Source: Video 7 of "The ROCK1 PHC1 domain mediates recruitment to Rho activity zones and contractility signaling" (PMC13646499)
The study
The authors use TIRF microscopy, which detects fluorescence close to the attached cell surface, in living U2OS cells to ask how the Rho effector kinase ROCK1 is linked to Rho activity at the plasma membrane, testing individual regions of ROCK1 and point mutants.

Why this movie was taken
It examines the isolated Rho-binding domain (RBD) from the ROCK1 coiled coil. Two representative cells are shown in greyscale, each as a pair of channels. In each pair, left is mCitrine-GEF-H1 C53R, a constitutively active Rho activator expressed to stimulate the contraction signalling network and used as a reporter of Rho activity. Right is an mCherry-tagged RBD: unmutated in A (RBD-ROCK1), carrying N1004T/L1005T in B (RBD-ROCK1mutRBD). Brighter signal is read as more protein near the membrane. Imaging began 42 h after plating on collagen-coated glass; 7.5 frames per min (8 s apart), printed clock 00:00 to 29:44 min:sec. Scale bars 10 µm.

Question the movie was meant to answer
How does the signal of each RBD construct behave over space and time relative to the GEF-H1 C53R signal in the same cell?

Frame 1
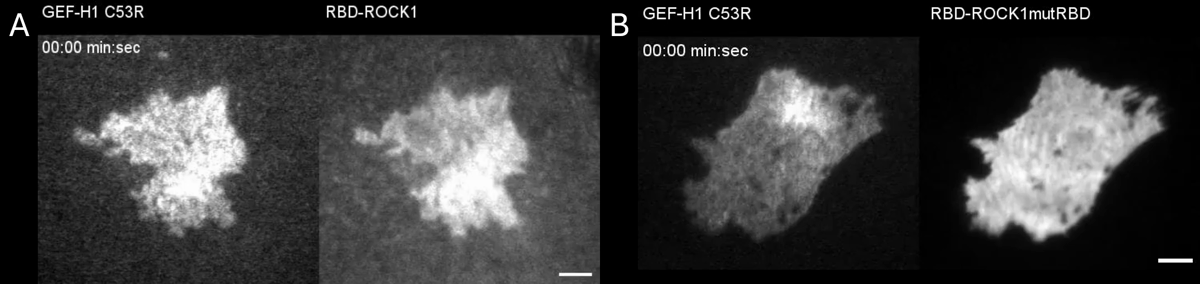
These U2OS cells carry a self-organising contraction network at their attached membrane. From earlier work, GEF-H1 loads Rho with GTP and is itself drawn to active Rho, so activity amplifies locally. Rho-GTP then engages ROCK, which promotes myosin II contraction, and slower myosin-linked inhibition shuts activity down, giving pulses and waves. The C53R change frees GEF-H1 from microtubules, which normally sequester it, so the GEF drives the network while its membrane enrichment reports Rho activity. The test is whether ROCK1's isolated Rho-binding domain, lacking the kinase and the other membrane-interacting regions, can follow that activity, and whether N1004T/L1005T, presumably weakening Rho contact, prevents it.

Rho activity is already uneven in both cells. In cell A, GEF-H1 is most concentrated in the lower central part of the attached area, and the unmutated RBD is also higher there, as binding to Rho-GTP would predict. In cell B, GEF-H1 forms an intense patch near one margin, yet the mutant RBD fills the footprint almost evenly, without a matching patch, like cytosolic protein lying within TIRF range. One time point cannot settle this: closer adhesion or thicker cytoplasm could brighten both channels in cell A, so correlated changes over time are the real test.

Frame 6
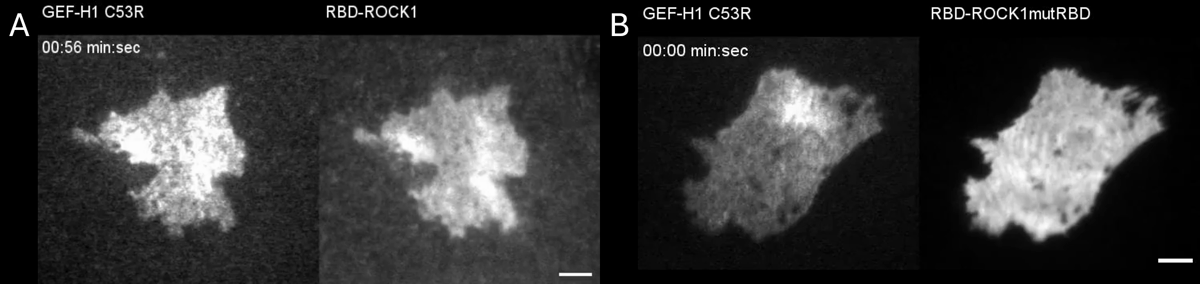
In cell A a wave of Rho activity crosses the attached membrane, and the unmutated RBD moves with it. By 00:24 the RBD-rich zone has spread from the lower lobe up the right flank, and GEF-H1 strengthens along the same path. By 00:56 both have faded across much of the lower lobe, the RBD keeping a strip along its right side, while a new focus enriched in both has appeared in the left lobe. Local amplification by GEF-H1 probably drives the spread, with delayed inhibition shutting off membrane behind it; myosin is not imaged here.

The cell outline barely changes, so closer adhesion or thicker cytoplasm now explains cell A's matching patterns less well. The RBD probably binds and leaves Rho-GTP within tens of seconds, without needing ROCK1's kinase domain. Whether it lags GEF-H1 is not resolved.

Cell B's clock still reads 00:00, so its unchanged pattern does not yet test the mutant.

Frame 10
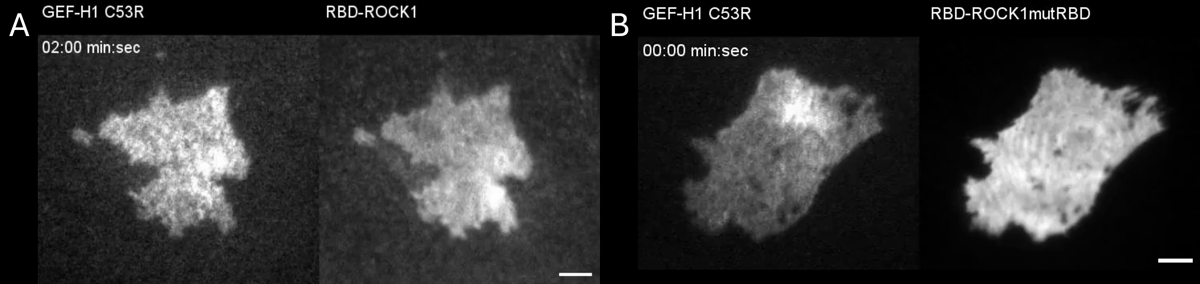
Rho activity in cell A completes a local pulse in the left lobe and rises again on the opposite side. The left focus intensifies in both GEF-H1 and the unmutated RBD by 01:12, retreats toward the lobe's inner lower edge by 01:28, and has dispersed by 01:44. The RBD strip in the lower lobe fades at 01:12, but that flank is enriched again by 01:44, and by 02:00 the RBD forms a compact focus there. This return about a minute after the last peak fits an excitable network recovering from inhibition, although one repeat does not establish a period.

The RBD's loss along with GEF-H1 strengthens the case for reversible Rho-GTP binding, since the left lobe stays attached and nearly unchanged in outline. The match is imperfect: at 02:00 GEF-H1 is strongest slightly above the RBD focus, which could reflect a timing offset or its noisier signal.

Cell B remains at 00:00, so the mutant is still untested.

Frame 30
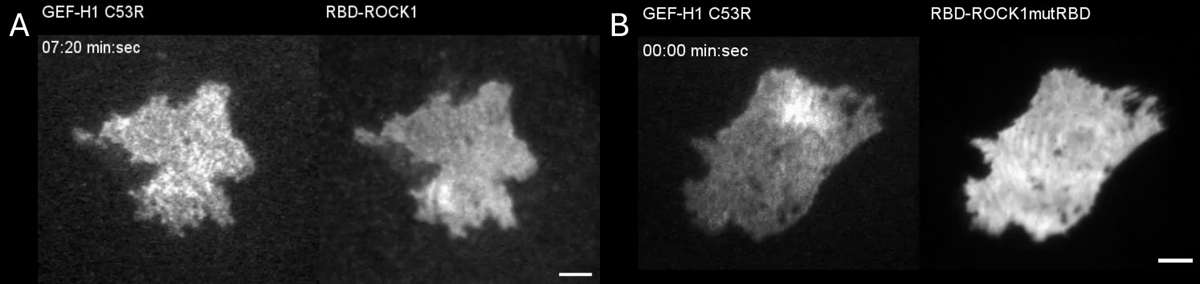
Rho activity in cell A now travels as a slow wave that the unmutated RBD follows, then returns in local pulses. From the lower lobe's right flank, where both proteins peak around 02:16 to 02:48, activity moves into the right of the main body as an intense matched focus by 03:20, reaches the upper interior by 03:52 to 04:24 and the notch beside the upper right arm by 04:40, covering roughly 16 µm in about two minutes. The left lobe lights up again in both proteins at 04:40, about three and a half minutes after its first peak. Both are more even at 05:28 and 06:32, then rise together in the left part of the lower lobe by 07:20.

The left lobe's return shows that its membrane can be re-excited, presumably once inhibition decays. At the right flank GEF-H1 and RBD both rise by about a third, so the RBD does follow Rho activity there; its higher absolute level looks like a standing offset, perhaps closer contact or thicker cytoplasm. RBD fades somewhat later than GEF-H1 as this pulse ends, so longer-lived Rho-GTP remains possible.

Cell B is still at 00:00, so the mutant remains untested.

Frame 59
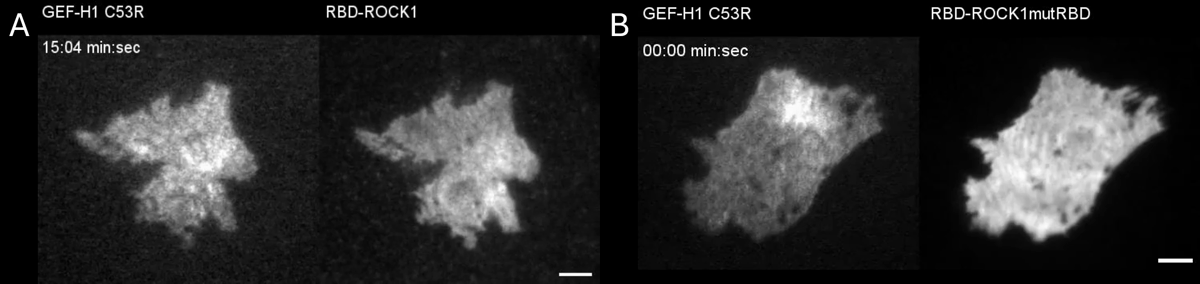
Rho activity in cell A keeps re-exciting the same membrane regions, but their order changes. After the pulse in the left part of the lower lobe at 07:20, the upper interior fires at about 08:00 and the left lobe peaks at 08:56 in both proteins. Activity then returns to the left part of the lower lobe by 09:28, before both proteins rise toward the centre-right at 10:00. In the next round the lower lobe comes first, at 12:24, and the left lobe follows at 13:28 to 13:44. The lower lobe thus fires both before and after the left lobe, which argues against one fixed path; each site probably fires when its own inhibition has decayed and a neighbour or local noise pushes it over threshold.

The compact focus matched in both proteins at 13:44 is gone by 15:04, again supporting reversible Rho-GTP binding. The left lobe's lower margin is already frayed and gapped by 13:28, perhaps from local contraction or detachment; myosin and adhesions are not imaged. The lower lobe's right flank again keeps RBD without comparable GEF-H1, consistent with a standing local offset.

Cell B is still at 00:00 and says nothing about the mutant's dynamics.

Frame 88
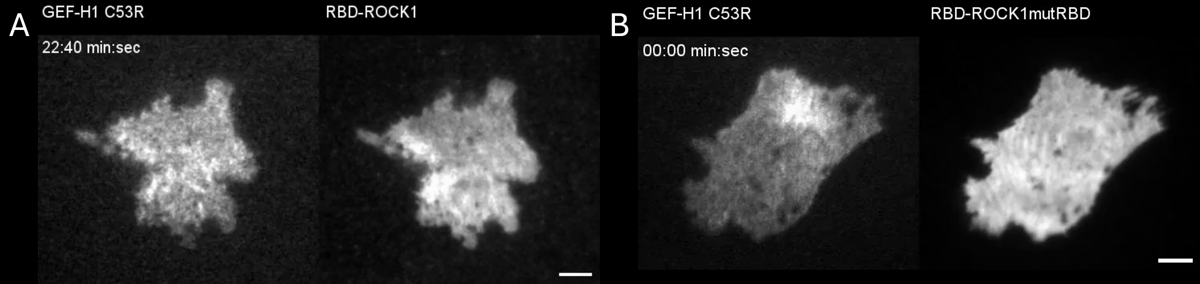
Rho activity in cell A travels as a wave, fires at scattered sites, quietens, then returns strongly along one margin. From the right of the main body, GEF-H1 and the unmutated RBD pass through the upper interior and across to the left lobe, which peaks at 16:48. Later foci do not form one continuous front: the notch beside the upper right arm rises at 17:36, dims by 18:08 and fires again at 18:40 to 19:12, when both proteins make an intense focus near the upper margin, while the lower lobe's left part is active from about 17:00 to 18:30. The left lobe responds briefly at 19:44.

Both signals are nearly even at 21:20. At 21:36 activity begins around the concave margin that joins the left lobe to the lower lobe, and by 22:08 to 22:24 both proteins form an intense crescent covering the two sides. By 22:40 it has weakened into one focus in the left lobe and one in the left of the lower lobe. The shared crescent suggests that local amplification spread both ways from one origin, with inhibition quenching the middle first.

The RBD focus on the lower lobe's right flank at 20:00 still exceeds its GEF-H1 match. Cell B remains at 00:00, so the mutant's dynamics are untested.

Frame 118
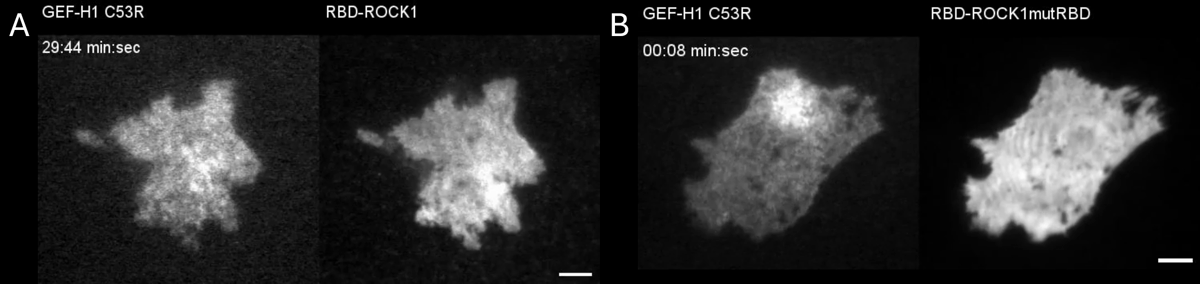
Rho activity in cell A stays excitable to the end of its recording, and the unmutated RBD follows its clearest late pulse. After a nearly even state at 23:52, both proteins rise on the right of the main body, with RBD strong there and on the right side of the lower lobe at 25:12. Activity then leaves the main-body site and fills the notch beside the upper right arm by 26:00 to 26:32. The left lobe ignites at 26:48 and peaks at 27:04, RBD about 60% and GEF-H1 about 40% above their usual share there, and both have gone by 27:52, when the left part of the lower lobe is active. This stepwise passage fits a wave around the attached area, although independent ignitions are not excluded, and supports repeated Rho-GTP binding and release. At 29:44 the RBD on the lower lobe's right flank again exceeds its GEF-H1 match, as it usually does there.

Cell B now advances 8 s. Its GEF-H1 patch becomes slightly brighter and more compact, while the mutant RBD stays broadly distributed with no matching focus. This fits lost Rho-GTP binding, but one interval cannot exclude a delayed or weak response, especially against such a strong, probably cytosolic, background.

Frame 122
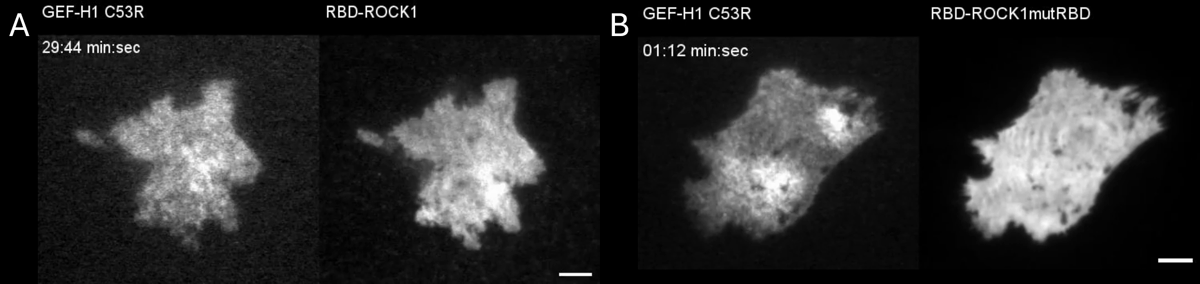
Cell B's Rho network is strongly excitable, yet the mutant RBD does not follow it. The GEF-H1 patch near the upper margin shifts toward the left edge by 00:24, is fading at 00:40 and is gone by 00:56. Meanwhile a new focus ignites beside the left margin at 00:40 and spreads inward across the lower body by 01:12, its advance probably driven by local amplification through Rho-GTP. A third site beside the frayed upper-right edge goes from faint to intense in about 16 s.

Through one shutdown and two separate ignitions, the mutant RBD stays broadly even, with no visible matching rise or fall. Because the first patch disappears without any RBD response, a simple delay is now a weak explanation; lost Rho-GTP binding fits better, although the bright, probably cytosolic, background could still hide slight recruitment. The steady mutant signal also argues that these GEF-H1 pulses are not caused by changing adhesion or cytoplasmic thickness.

Cell A's recording has ended at 29:44.

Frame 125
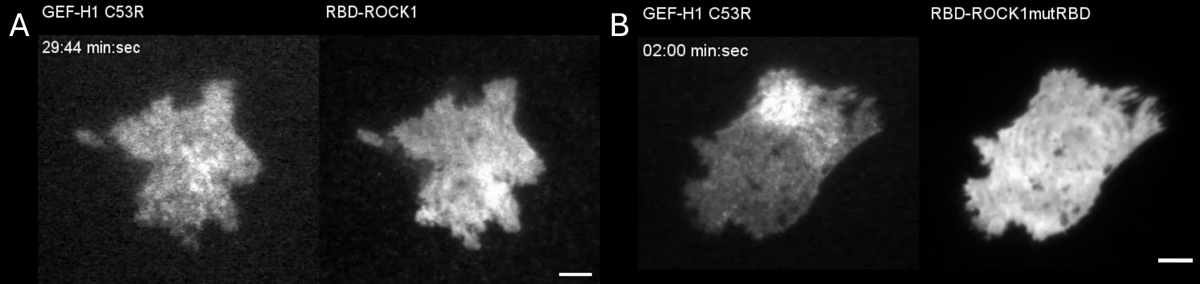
Rho activity in cell B now travels as waves. The focus beside the frayed upper-right edge broadens by 01:28, then its brightest part moves along the upper region and reaches the upper margin by 02:00, roughly 15 µm in 48 s. Between sampled times the bright zones overlap, so a spreading front fits better than separate ignitions; GEF-H1 probably amplifies Rho-GTP ahead while slower inhibition quenches the membrane behind. The lower-body wave shifts toward the right flank by 01:28 and is nearly gone by 02:00. At 01:44 weaker GEF-H1 links the two along that flank, then dims, perhaps because they met membrane made refractory by each other.

The upper margin fires again about a minute after its first patch faded, so inhibition there is short-lived.

The mutant RBD shows no matching travelling enrichment, strengthening the case for lost Rho-GTP binding; its faint concentric rings are probably optical interference.

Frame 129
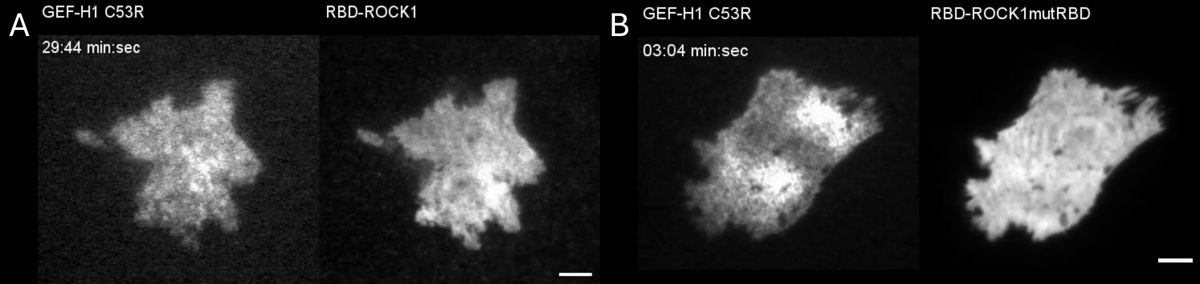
Cell B's Rho network runs through a similar sequence a second time, so its waves now look close to oscillatory, though the two regions have shifted relative to each other. GEF-H1 again withdraws from the upper margin toward the left edge by 02:16, and by 02:32 only a faint band and a slight rise at the left margin remain. Within 16 s the lower body and the area beside the frayed upper-right edge ignite together, whereas in the first round the lower body led by about half a minute. By 03:04 the lower focus has moved inward and the upper one has reached the right flank. The frayed-edge site returns after about 1 min 36 s and the lower centre after about 1 min 52 s, which probably reflects how long inhibition takes to decay at each place; two rounds are still few. Quiet membrane separates the two foci at ignition, so they probably recovered independently rather than one triggering the other.

The mutant RBD stays broadly even through both the quiet phase and the two ignitions. Missing the signal in a second cycle makes a chance failure unlikely and further supports lost Rho-GTP binding, although slight recruitment could still be masked.

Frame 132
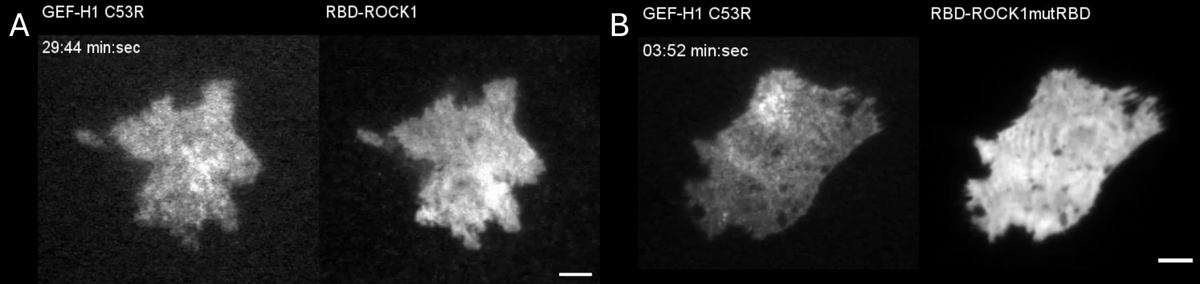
Cell B's Rho network completes its second round with waves that take much the same routes, so the repetition now covers their travel and decay as well as their ignition. GEF-H1 leaves the area beside the frayed upper-right edge, weakens as it crosses the upper interior by 03:20, then builds into a compact patch near the upper margin by 03:52, about 1 min 52 s after its first-round counterpart.

The lower wave again meets the upper one. By 03:20 the membrane behind it is already quenched and its band reaches the right flank, where activity joins that coming down from the frayed edge, as it did in the first round. By 03:36 only a remnant is left there, and by 03:52 a faint rim beside a central zone that has stayed low in GEF-H1 throughout. Two fronts that run into each other's refractory membrane would die like this; in the same kind of cell, Rho wave fragments have been seen to annihilate or merge [PMC7710677]. The quiet central zone may also be poorly excitable and block other exits.

The mutant RBD follows neither the travelling patch nor the dying band, again consistent with lost Rho-GTP binding.

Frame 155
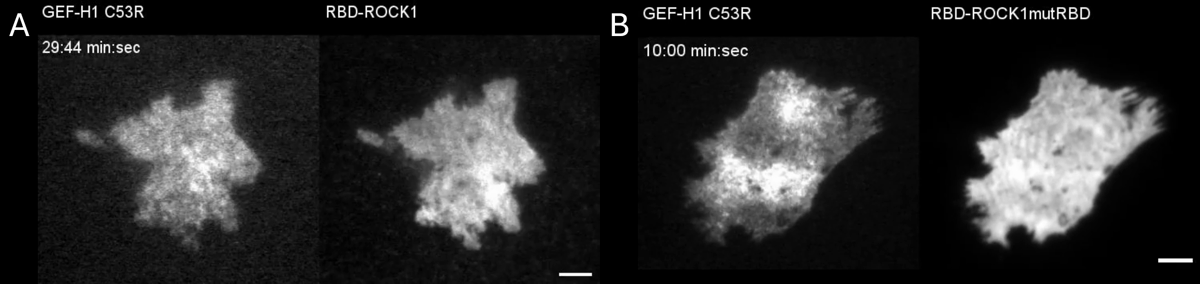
Cell B's two active regions turn out not to be locked together, yet they can ignite each other through the right flank. Two lower-body waves, strongest near 04:24 and 06:16 to 06:32, run to the right flank while the upper region stays quiet from about 04:08 to 07:20, so it missed at least one round and my near-oscillatory description of the whole cell was too strong. The first wave dies at the flank. The second keeps moving up it at 07:20, and the area beside the frayed edge fires at 07:36 while the lower left re-ignites.

Both regions are strongly active at 08:08 and nearly even by 08:56. The next response begins beside the frayed edge alone at 09:12 and spreads both into the upper interior and down the right flank by 09:44, as the lower left ignites separately; by 10:00 GEF-H1 forms an intense band across the lower body. The flank thus seems to carry Rho activity in either direction, probably by local amplification, around a central zone that again stays low.

The mutant RBD looks much the same at 08:56 and 10:00. Even this broad, strong GEF-H1 rise recruits none visibly, sharpening the contrast with the unmutated RBD.

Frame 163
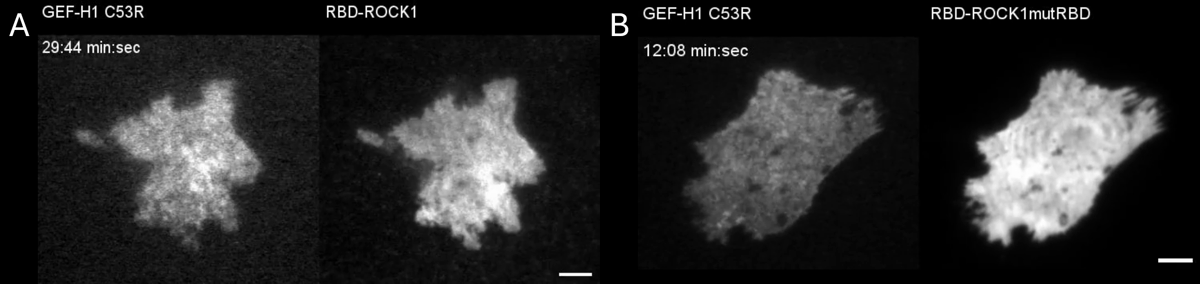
Cell B's Rho network burns out one large response and mounts another almost as broad before falling quiet, with its two regions back in step. By 10:32 GEF-H1 has largely left the broad lower band and the upper focus, while a new focus lights the right flank below the frayed edge. By 11:04 GEF-H1 is concentrated beside that edge and in the left of the lower body. At 11:36 the upper margin and much of the lower body are active together, covering about a third of the attached area, against nearly two fifths at 10:00. By 11:52 only the upper margin and the lower right flank remain, and 16 s later both foci are gone. The lower centre has peaked twice in 96 s, so even a large response leaves inhibition that clears within about a minute and a half. The regions differ in timing from round to round, so their coupling looks intermittent rather than absent.

The mutant RBD neither follows these foci nor dims when GEF-H1 leaves the membrane, as expected without Rho-GTP binding.

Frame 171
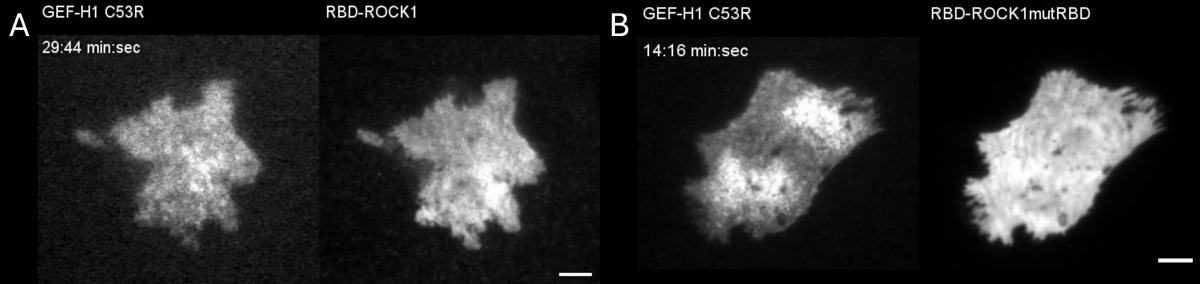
Cell B's lower body emerges from the quiet phase with a single Rho wave that runs on to ignite the upper region. GEF-H1 ignites inside the left margin at 12:24, fills the lower body by 12:56 and contracts toward the right flank by 13:28, the membrane behind already quenched. Its centre moves about 20 µm in the 48 s to 13:28, close to the earlier waves' speed, as expected if the same amplification and delayed inhibition set the pace. The remnant then climbs the flank to just below the frayed edge by 13:44, and intense activity fills that edge by 14:00. The overlapping steps favour a wave that carried excitation there, although the upper region had also had nearly 3 min to recover.

The lower centre meanwhile re-ignites at 14:00, about a minute after it was bright, and activity reaches the left side by 14:16. The membrane behind the wave was therefore excitable again by the time its front reached the upper region, so both regions now fire together.

The mutant RBD shows no corresponding enrichment during the wave or the intense double ignition, again fitting lost Rho-GTP binding.

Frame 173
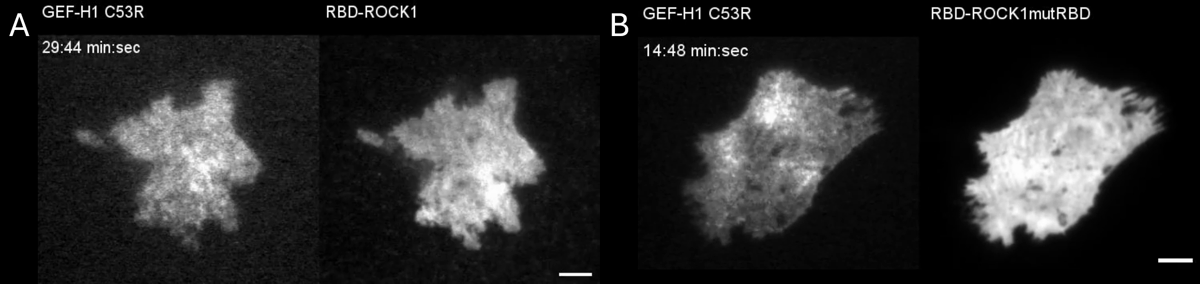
Cell B's double ignition now runs outward and dies, with the lower response splitting into two remnants. By 14:32 GEF-H1 has weakened across the lower centre while persisting along the left side and in a band toward the right flank. By 14:48 only a dim left-margin patch and a small right-flank focus are left, with quenched membrane between them. This is what an excitable response does when it spreads both ways from a shared origin and inhibition builds first where activity began, although separate decay of two neighbouring foci could look similar.

The upper focus repeats its earlier route, moving from beside the frayed edge to near the upper margin, roughly 16 µm in 32 s, and shrinking to about half its area as it goes. Fixed routes probably reflect local differences in excitability. GEF-H1 at the right flank looks streaky, perhaps because Rho activity or the GEF is organised along actin bundles, which are not imaged here.

The mutant RBD shows neither the split nor the travelling focus, again consistent with lost Rho-GTP binding.

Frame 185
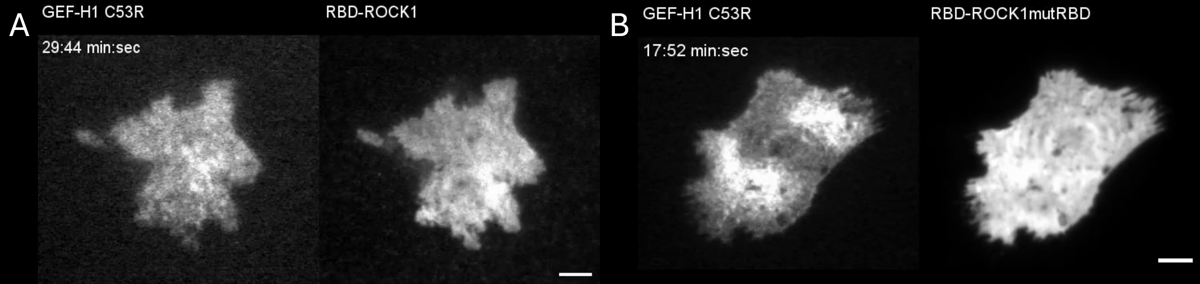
Cell B's lower body sends out another single Rho wave before both regions fire strongly, repeating the pattern from 12:24 to 14:16. GEF-H1 is nearly even at 15:12, ignites at the lower left by 15:52 and fills much of the lower body by 16:16. By 16:48 the origin is quenched, and activity persists at the left margin and in a band toward the right flank. This separation after a visible shared origin supports my earlier splitting interpretation, with the poorly excitable central zone perhaps dividing the front.

The right-hand part of the wave again climbs the flank: it narrows there at 17:04, lies just below the frayed edge at 17:20, and that edge is intensely active by 17:36. The lower body has only begun to re-ignite then and becomes strong by 17:52, so the upper region was probably triggered by the arriving wave rather than by simultaneous recovery. The upper region now fires about once for every two lower responses, perhaps because it recovers more slowly.

The mutant RBD stays broadly even through both the wave and the double ignition, again consistent with lost Rho-GTP binding.

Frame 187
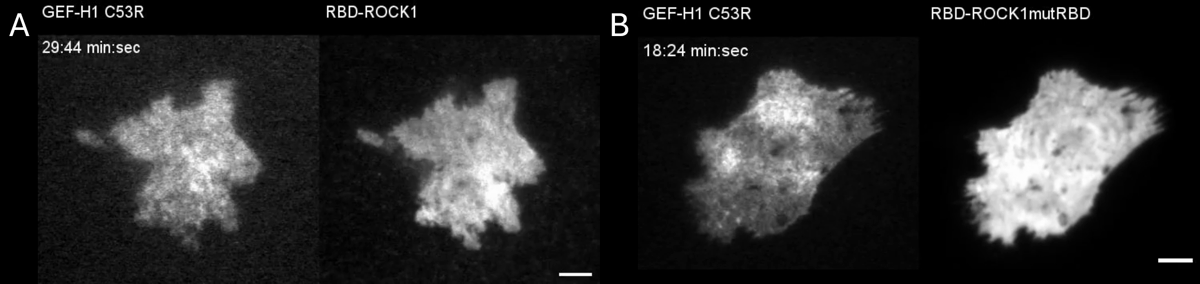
Cell B's double ignition spreads outward and dies along almost the same course as the one at 14:16 to 14:48. The lower response reaches the right flank by 18:08 while already weakening at its centre. By 18:24 GEF-H1 remains in a compact left-margin patch and a weak, streaky band at the right flank, beside the poorly excitable central zone. The membrane lit first is therefore quenched first, strengthening the splitting interpretation.

The upper focus again moves from beside the frayed edge toward the upper margin, roughly 14 µm in 32 s, dimming as it goes. Both regions reach matching states 3 min 36 s after the earlier double ignition, during which the lower body fired twice at uneven intervals. This supports one upper response per two lower ones, probably through slower upper recovery, though two such cycles cannot prove locking.

The mutant RBD follows neither the split nor the travelling focus, again consistent with lost Rho-GTP binding.

